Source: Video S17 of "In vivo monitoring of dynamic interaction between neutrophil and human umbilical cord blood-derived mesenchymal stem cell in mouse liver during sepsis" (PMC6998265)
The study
The authors inject human umbilical cord blood mesenchymal stem cells into mice, induce sepsis with lipopolysaccharide (LPS), and use two-photon imaging of the liver in living, anaesthetised mice to study how host cells and the injected cells behave.

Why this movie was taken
It is a preliminary experiment in CX3CR1-GFP+/− mice, in which more than one liver cell type can be GFP-positive. The text describes the liver as inflamed; the usual protocol is LPS 0.5 mg/kg given 6 h before imaging, but the caption does not give the treatment or say whether stem cells were injected. Green is endogenous GFP, in cells the caption calls liver capsular macrophages (LCMs); blue is second harmonic generation, a label-free signal from fibrillar collagen. The small pale dots are not explained. Single panel; 13 frames, 1 min apart, printed clock 00:00:00 to 00:12:00 (12 min). The methods give stacks 40 µm deep with 1 µm steps. Scale bar 40 µm.

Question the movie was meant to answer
Where are the green cells relative to the collagen signal, what shapes do they have, and do they change or move over time?

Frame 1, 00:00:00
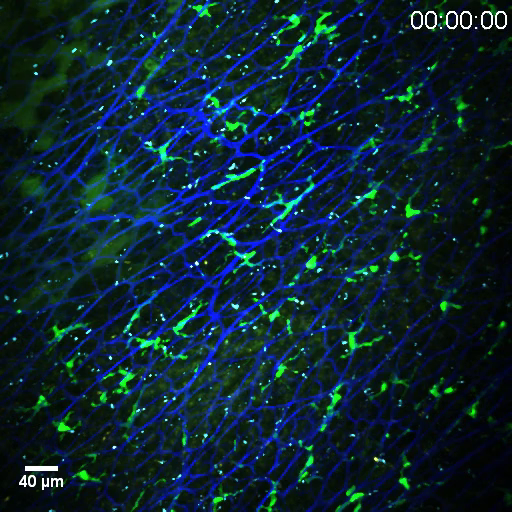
The liver capsule is a thin sheet of fibrillar collagen, covered by mesothelium, that encloses the hepatocytes. In other mouse studies its resident macrophages (LCMs) are CX3CR1-positive, branched and largely replenished from blood monocytes. They sample their surroundings and, when bacteria arrive from the peritoneal cavity, help recruit neutrophils. Kupffer cells, by contrast, sit in the sinusoids and mostly lack CX3CR1. The movie asks whether the GFP cells keep to the collagen layer, and whether they probe in place or crawl.

At the start, second harmonic signal shows a mesh of collagen bundles, mostly running along one diagonal and joined by finer cross-links. Dozens of GFP cells are scattered through it without forming a cluster. Many have a bright body and several processes. Others are stretched along the bundles, such as the forked cell in the tighter close-up, and a few are compact. These shapes and positions fit LCMs, but monocytes or dendritic cells could also carry GFP, and overlap with collagen does not prove contact if depths are merged. The broad, dim patches to one side are probably autofluorescent hepatocytes just below; the small dots remain unidentified. One frame cannot separate resting from LPS-activated cells, so motility is still open.

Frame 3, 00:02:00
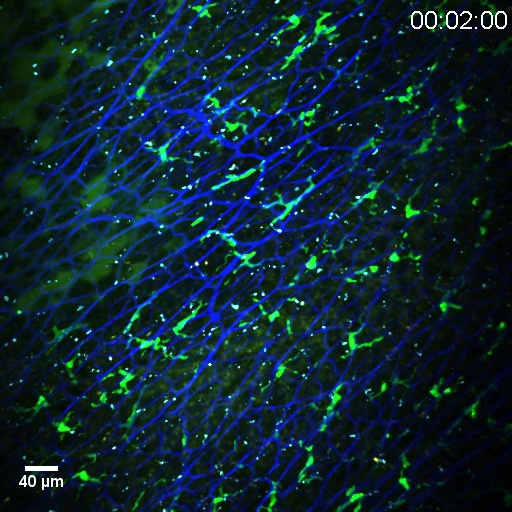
The GFP cells hold their places in the collagen mesh over these two minutes, as anchored resident macrophages would. The forked cell keeps its body, its branch points and the reach of its arms, and neighbouring branched and elongated cells stay beside the same bundles. In other studies, monocytes patrolling small vessels crawl about 10 µm per minute (PMC5742122), which would carry a cell roughly half the scale bar here; no cell I can follow does that. This favours LCMs over crawling monocytes, but two minutes is too short to exclude slow migration or probing by fine tips. Most small dots also keep their positions relative to the collagen, so they are not flowing freely in blood.

The dim, cell-sized patches become more extensive, while one branched GFP cell near their edge loses well over a third of its brightness without moving away. The collagen bundles beside that cell keep almost all of their signal, so a depth shift alone does not explain the fading well; a change in the cell itself, such as loss of GFP, is possible. The patches could be hepatocytes below or flat mesothelial cells above.

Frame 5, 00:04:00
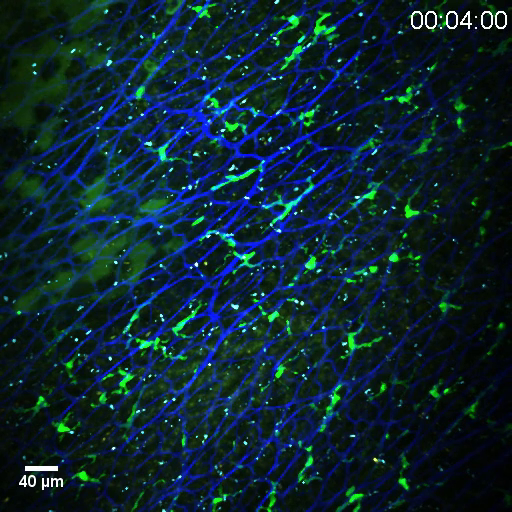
The GFP cells are still anchored in the capsule: after four minutes none that I can follow has left its neighbouring collagen bundles, which strengthens the case for resident LCMs over crawling monocytes. The forked cell keeps its main arms and the fine process at its lower end. Its short side branch looks thinner and dimmer at the tip, but its base stays put, so slight retraction is possible. Most cells keep their overall shapes, but not all: another branched LCM, close to the dim patches, loses a thin arm while its body and remaining processes stay in place.

The dim patches beside the collagen keep spreading, while the branched cell at their edge fades almost completely in place. Making and maturing new GFP normally takes tens of minutes, so the patch brightening is too quick for induction. Collagen next to the fading cell loses only about 5% of its signal, so sinking or tilting of the tissue is not an adequate explanation. The LCMs nearest the patches may be losing GFP or collapsing as the tissue beside them changes, but the fading alone does not show that a cell died.

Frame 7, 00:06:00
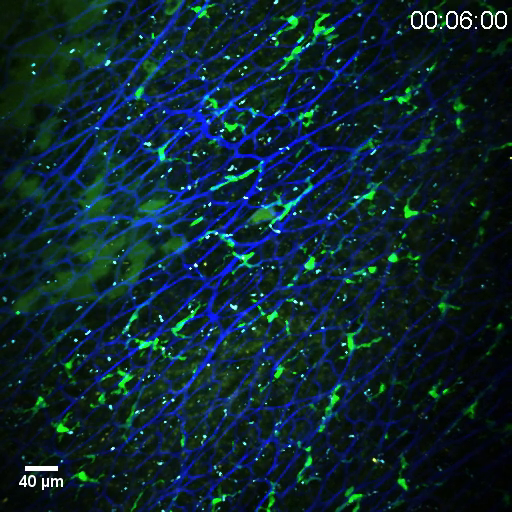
A single cell-sized area lying between the arms of the forked LCM lights up over about two minutes. It is faint at 5 min and clearly outlined at 6 min. At roughly 30 µm long, even and without processes, it looks like a mesothelial cell or hepatocyte rather than a macrophage that crawled in. The surrounding collagen and the LCM barely change, and another patch near the dim region also brightens on its own, so at least some patches probably reflect changes in individual cells. Relative to its signal in the GFP channel, the new area gives about three times more light in the movie's third channel than the LCMs do. That is not plain GFP and fits a broad autofluorescence, for instance from flavins in a stressed cell, although the movie has no death marker. The dim patches are still spreading, and a first trace of haze appears in a separate region near another branched LCM.

The forked LCM stays anchored, and the tip of its short side branch has gained a second prong, so fine remodelling is possible while steady retraction looks unlikely. In the peritoneal lining, resident macrophages extend processes to cloak damaged cells; here no arm visibly wraps the patch yet. The other traceable LCMs hold position.

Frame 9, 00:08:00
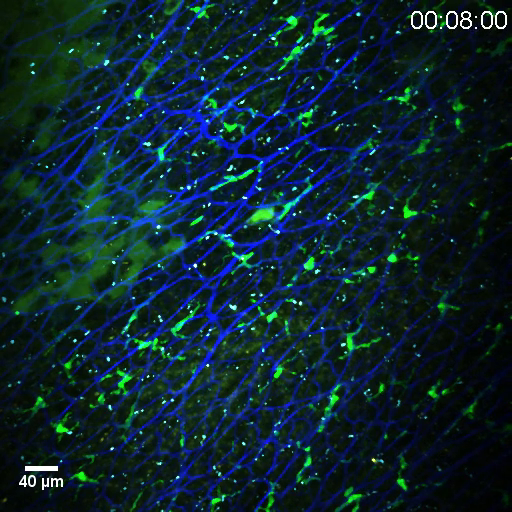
The forked LCM abruptly loses several of its arms, just after the cell-sized area between them brightens. By 7 min the arm beside the bright area has gone, leaving bare collagen, and the lower arm has lost about 15 µm of its thick part; the fine process beyond is fading. By 8 min the side branch has thinned and the newer prong of its split tip has rounded into a bead. The body stays bright and the long arm on the main bundle, over 30 µm, remains. Nearby collagen changes little, so a depth shift is unlikely.

Macrophage processes usually retract a few micrometres per minute, so this loss suggests fragmentation or abrupt collapse, perhaps from local injury. Soluble GFP may escape from broken arms before the body is affected. The bright area now rivals the LCM's body, but its third-channel signal is still too strong for GFP alone, so a damaged, autofluorescent neighbour is likelier than a bleb of this LCM or a cell filled with its GFP. Nothing here shows cloaking, which would extend arms. Meanwhile the larger dim patches keep spreading, and the separate haze near another branched LCM strengthens.

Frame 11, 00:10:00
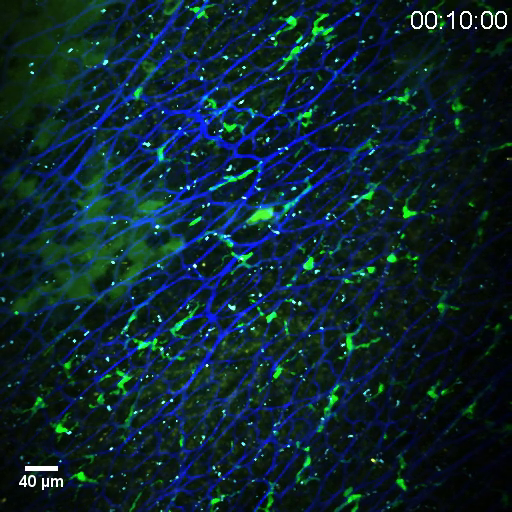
The damaged LCM keeps deteriorating, but more slowly: after the abrupt loss of its arms, what remains now fades in place. Its body and shortened lower arm dim and thin over two minutes, and the stalk of the side branch almost disappears, while the bead at its tip stays bright as if pinched off and sealed. No new arm grows out. This cell loses about a quarter of its signal, whereas most LCMs elsewhere lose only around 5%. Slow bleaching could explain the small general loss but not the local one, and nearby collagen is steady, which argues against a depth change. Loss of soluble GFP through a leaky membrane would fit, but no death marker tests this.

The bright area beside it keeps its outline and becomes slightly brighter and more uniform. That fixed edge favours a bounded neighbouring cell over a spreading bleb, and its broad emission still favours autofluorescence over GFP received from the LCM.

Other traceable LCMs keep their positions beside the collagen. None visibly sends processes or crawls toward the site; in the cornea, CX3CR1-GFP macrophages extend projections toward microdamage within minutes (PMC9939765).

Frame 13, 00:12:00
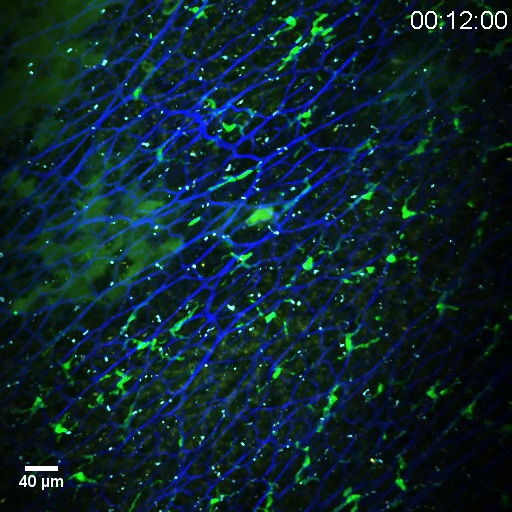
The loss of macrophage signal now reaches further cells, so the damaged LCM is not an isolated case. A branched GFP cell well away from the bright area dims at 11 min and is nearly gone by 12 min, as a diffuse haze that began some 30 µm away several minutes earlier spreads over it; part of its neighbour fades too. GFP signal also falls on both sides of the bright area. All of this happens in place: no cell leaves a track, and collagen beside the vanishing cell keeps its brightness, so a local depth shift is a weak explanation.

Fading macrophages beside brightening patches recur here, which suggests local cell stress or membrane leakage. In the study's control-condition movie, cell-sized areas with dark, nucleus-like holes brighten and spread with the same broad emission, so the patches do not require LPS; surgery or the laser could be responsible. The bright area keeps its outline but dims slightly, so its rise has ended.

Most traceable LCMs still sit beside collagen, branched or stretched along it, and none crawls away. Over 12 minutes the movie therefore supports anchored cells, with abrupt shape or signal loss in a few, but it cannot establish death, GFP transfer or an LPS effect.

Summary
The liver capsule's collagen mesh holds scattered CX3CR1-GFP cells. Their branched or elongated shapes and fixed positions fit resident capsular macrophages (LCMs), which in other studies sample the liver surface and help recruit neutrophils. From 0 to 4 min, the cells I could follow stayed beside the same bundles, although one near the dim patches faded in place and another lost a thin arm. Those patches kept spreading through 12 min, and a separate haze began near 6 min. Their broad emission is unlike that of the GFP cells and fits autofluorescent hepatocytes or mesothelial cells.

At 5–6 min, a cell-sized area lit up between the arms of a forked LCM. Between 6 and 8 min that LCM lost several arms, keeping its body and one long arm, and a bright bead formed at its side branch. The rest faded through 12 min, while the bright area kept its outline and peaked near 10 min. Another branched cell nearly vanished at 11–12 min as the haze spread over it. Local injury with membrane leakage could link these changes, but neither death nor GFP transfer is shown. Most other traceable LCMs stayed anchored.

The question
Partly answered. The 0 min frame shows GFP cells scattered through the collagen mesh, many branched, others stretched along bundles and a few compact. They overlap the collagen layer, but contact is unproven because depths may be merged.

Comparing 0, 4 and 12 min, no cell I could follow crawled away; most shifted only about 1 µm relative to the collagen. The movie clearly argues against rapid patrolling by these cells. It cannot exclude slow migration or fine probing. Shape does change in a few: the forked LCM is intact at 6 min, has lost several arms by 8 min and is faint at 12 min. Nearby collagen stays bright, so a depth shift is a weak explanation, but injury and collapse cannot be told apart. Cell identity and any LPS effect are also unresolved.

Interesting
1. A neighbouring area brightens before the forked LCM loses its arms. A stressed mesothelial cell or hepatocyte might precede LCM damage. GFP leaking into it is less likely as the main source, because its emission is too broad. The order is clear; cause is uncertain. Test with a membrane-impermeant death dye, spectral imaging and GFP-negative controls, varying laser power.

2. GFP cells fade in place near spreading dim patches or haze while collagen beside them changes little. Regional stress could affect several cell types. Similar patches spread in the study's control-condition movie, so surgery or imaging is a possible cause without LPS. Confidence is moderate that the fading is local and real, low for its cause. Compare complete z-stacks over time, with a second stable label in the macrophages, at several laser powers, in LPS and saline mice.

3. No neighbouring LCM visibly extends arms or crawls toward the bright area through 12 min, although peritoneal macrophages can cloak damaged cells. Capsular LCMs may respond weakly, or there may be no injury to sense. Confidence is moderate for crawling, low for fine processes. Make a small laser lesion and image faster for longer, with and without LPS.

